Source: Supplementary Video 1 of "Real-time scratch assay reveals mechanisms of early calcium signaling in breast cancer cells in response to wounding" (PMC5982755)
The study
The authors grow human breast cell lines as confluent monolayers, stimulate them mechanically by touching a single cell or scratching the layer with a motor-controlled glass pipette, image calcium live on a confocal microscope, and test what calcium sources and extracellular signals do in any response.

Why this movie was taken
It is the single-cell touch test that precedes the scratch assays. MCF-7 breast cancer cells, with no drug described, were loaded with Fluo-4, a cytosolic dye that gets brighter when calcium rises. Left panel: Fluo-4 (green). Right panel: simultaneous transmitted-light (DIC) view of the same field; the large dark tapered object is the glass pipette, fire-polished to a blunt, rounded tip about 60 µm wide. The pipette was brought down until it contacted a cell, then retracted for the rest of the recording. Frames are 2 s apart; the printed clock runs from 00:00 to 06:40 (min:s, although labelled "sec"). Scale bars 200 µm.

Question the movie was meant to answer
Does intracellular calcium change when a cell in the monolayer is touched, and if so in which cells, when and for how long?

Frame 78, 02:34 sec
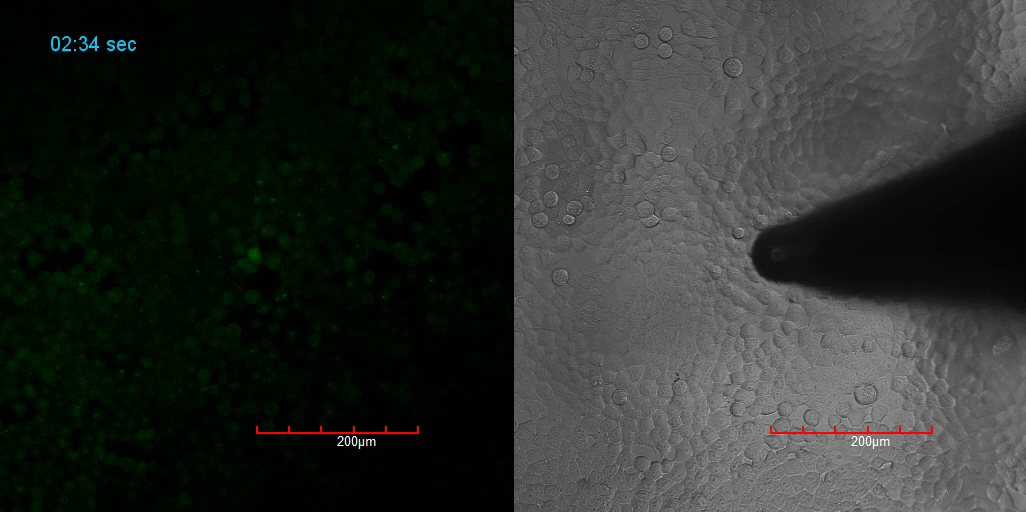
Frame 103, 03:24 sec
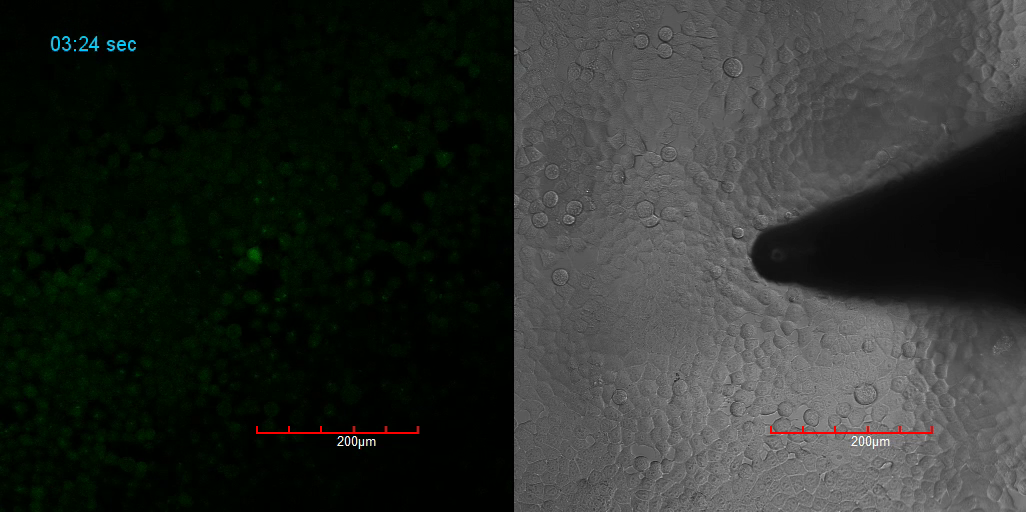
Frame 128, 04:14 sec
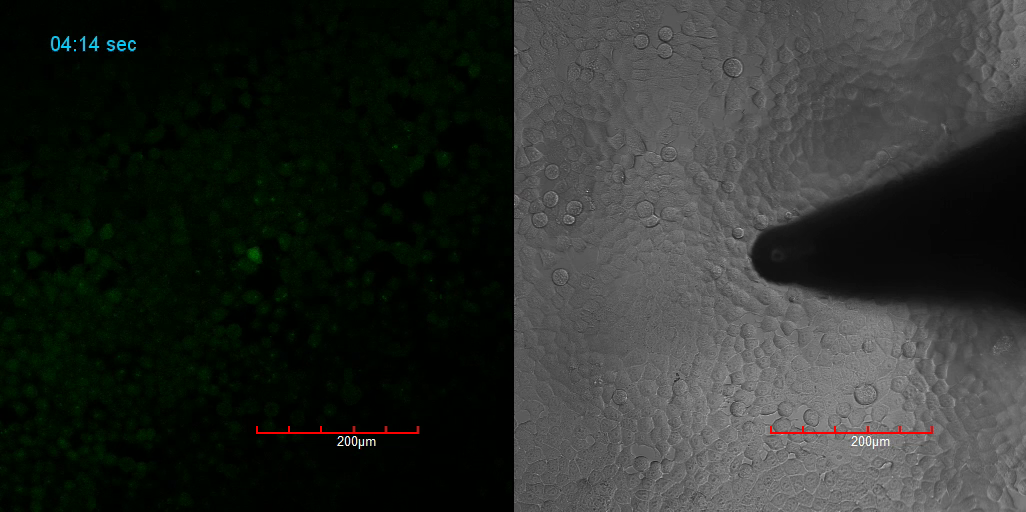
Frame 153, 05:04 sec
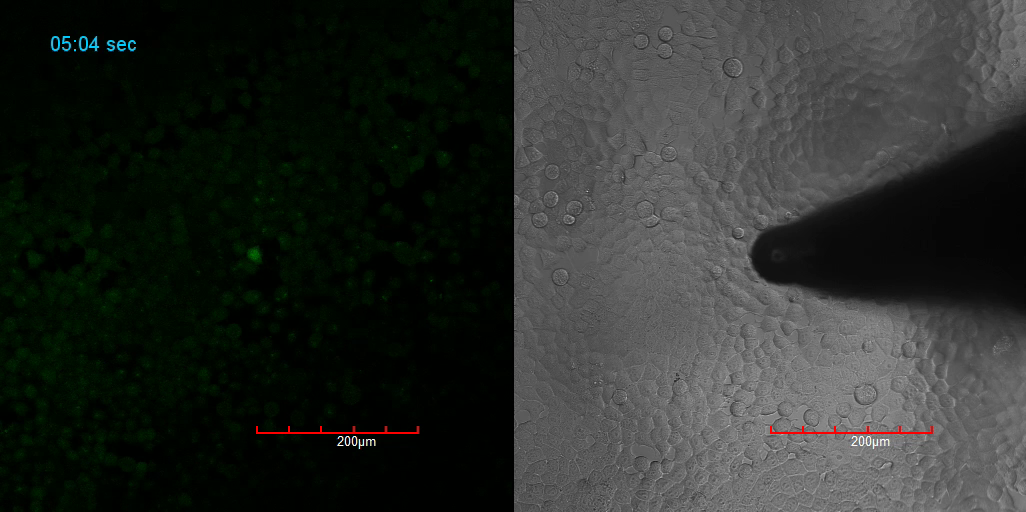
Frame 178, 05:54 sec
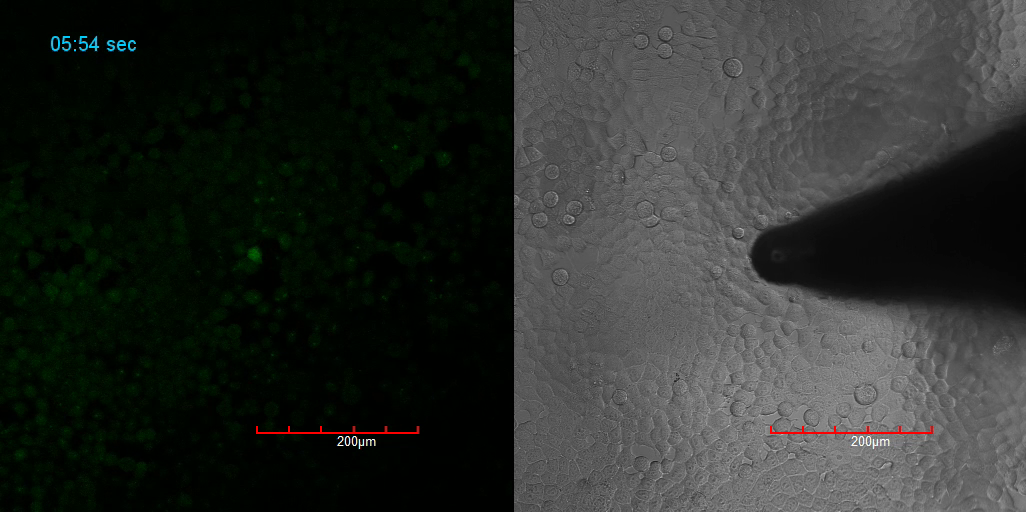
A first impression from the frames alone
One touched cell dips, raises calcium again and holds a plateau for minutes without exciting its neighbours. Seen: this cell is the only one clearly bright at the touched site from about 02:18 to 06:40. It regains about a quarter of its Fluo-4 signal between about 02:22 and 03:48, then stays almost level at about five times rest and keeps its outline. Known: a single emptying of stores should be cleared within tens of seconds. Inference: entry and pumping reach a new steady state, through a small leak, a locked-open mechanosensitive or store-operated channel, or damaged pumps. The re-rise after partial recovery is the unusual part, because a wound that is simply resealing should only decline. High calcium without any re-ignition also implies that calcium alone is not the exported signal.

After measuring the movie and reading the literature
Touched cell's calcium falls, then climbs again
In one recording, after a glass tip pressed on a sheet of breast cancer cells, one contacted cell's calcium signal fell with its neighbours', then climbed by about a quarter and stayed about five times above rest for minutes while the cells around it stayed quiet.

First, what is missing. This is one cell in one touch recording, with no drug, viability dye, ratiometric dye or z-stack. The cause is therefore untested.

What is seen: two contacted cells light up in the same frame (0:44), then a ring, then a wave. One of the two fades with a time constant of about 46 s to below its resting brightness, so it loses its dye. The other is the cell in question. From a peak of 147 it falls to 53.6 at 2:16-2:30, turns, and climbs to 67.7 by 3:42-5:18, about five times its rest of 12.9, ending at 61.7. The rise is 26%, with noise of 0.8. The sheet and pipette are still and the layer does not brighten. Nearby cells do not respond. By a half-maximum outline, area holds and signal rises 35%; by a narrower outline, area falls 12% and raw signal rises only 14%. Some compaction is possible, and movement in depth was not testable.

What is inferred: the fall coincides with the end of the transient in ring cells (116 s against 118 and 132 s). Those return to rest while this cell turns upward, as if a slower calcium entry continued underneath. In the paper's scratches, edge persistence is lost without external calcium, survives thapsigargin, and returns when calcium is restored. Sustained entry is thus the reasonable account of the plateau; its route cannot be named.

The re-rise is less well explained. Among persistent scratch-edge cells, 6/85 in control and 6/83 in thapsigargin pass a position check, but 0/79 with apyrase and 0/8 with the P2Y2 blocker; 0Ca+EGTA left none to test. Thapsigargin candidates argue against the dip being simply the end of store release. The apyrase zero leaves room for an ATP contribution, or for movement hiding the effect. Most candidates overlap neighbours; one control cell, up 82% at unchanged size, is convincing.

The first reader's observation stands. Its mechanism is partly supported, since pump failure or leak remains open. Its claim about the exported signal does not follow, because neighbours had just fired.

The paper already marks this cell in Figure 1A as persistently elevated. It plots only pooled, smoothly decaying edges. A later paper describes release then persistent influx in breast epithelium, and later calcium events at wound edges are known in cornea. What remains is a small single-cell detail of a reported phenomenon.

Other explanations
1. Incomplete resealing or failing pumps/mitochondria in an injured cell (about 18%). For: its co-responder loses its dye. Against: this cell keeps dye and outline for 4 min; the paper's persistent edge cells at 50 min were PI-negative. PI was not used here.
2. Compaction, rounding or axial movement (about 18%). For: single-wavelength slice, small area loss and only +14% integrated signal by one outline, neighbour collapsing beside it, and many re-rises in other movies were moving cells. Against: +35% by the background-subtracted half-maximum outline, nearly fixed centroid, still pipette and layer.
3. Second purinergic response to ATP or contents from the dying neighbour (about 10%). For: the neighbour's dye loss overlaps the re-rise; 0/79 with apyrase and 0/8 with the P2Y2 antagonist. Against: no other adjoining cell rises; the neighbour's loss runs from touch with one time constant (44-47 s); 6/83 under thapsigargin.
4. Continued pressing by the tip (about 4%). Its lateral position is fixed; its height is unknown.
The inference that 'calcium alone is not the exported signal' is not supported: neighbours had just fired and may be refractory, and the plateau is under half the peak. That a resealing wound 'should only decline' was not tested.

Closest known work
Nearest: PMC5982755 (source, opened). Same cell, plateau reported and marked; external-calcium-dependent persistence at scratch edges. What is left as new is only the dip and +26% re-rise in that one cell.
PMC7584994 (opened in passages): breast epithelium, immediate rise then persistent influx through NOX2/ROS/TRPM8; same two-part logic, described as averaged traces in MCF10A; there thapsigargin blocked both parts.
PMC6481807 (opened in passages): corneal scratch; calcium events in leading-edge cells for up to 2 h, so later rises at edges are known; those are purinergic and correlated between neighbours.
PMC7895973 (opened in passages): laser-wounded MCF-7; rise until hole closure, then decay to baseline in the typical case; no second rise in the passages read.
PMC11023258 (opened in passages; nothing matching found). PMC4387530 (search opening only).

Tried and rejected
Loose fixed-point detector: 25/1175 cells in control, 29/278 in apyrase; edge cells move, so not used. First strict test used box means polluted by neighbours, and its null used peak-phase residuals (172/430 false hits); the null was replaced in a check by late-noise surrogates (0/425 control, 1/415 thapsigargin, 4/395 apyrase, 0/40 P2Y2). That null tests noise only, not movement. Integrated signals in the scratch movies merged neighbours and mostly fell (0.23-1.03 in 11 of 12 passing cells; 1.61 in cell 288,43), so the 12 are candidates, not confirmed repeats; nine were inspected. Global brightness change, in-plane drift and pipette motion do not explain the main cell.

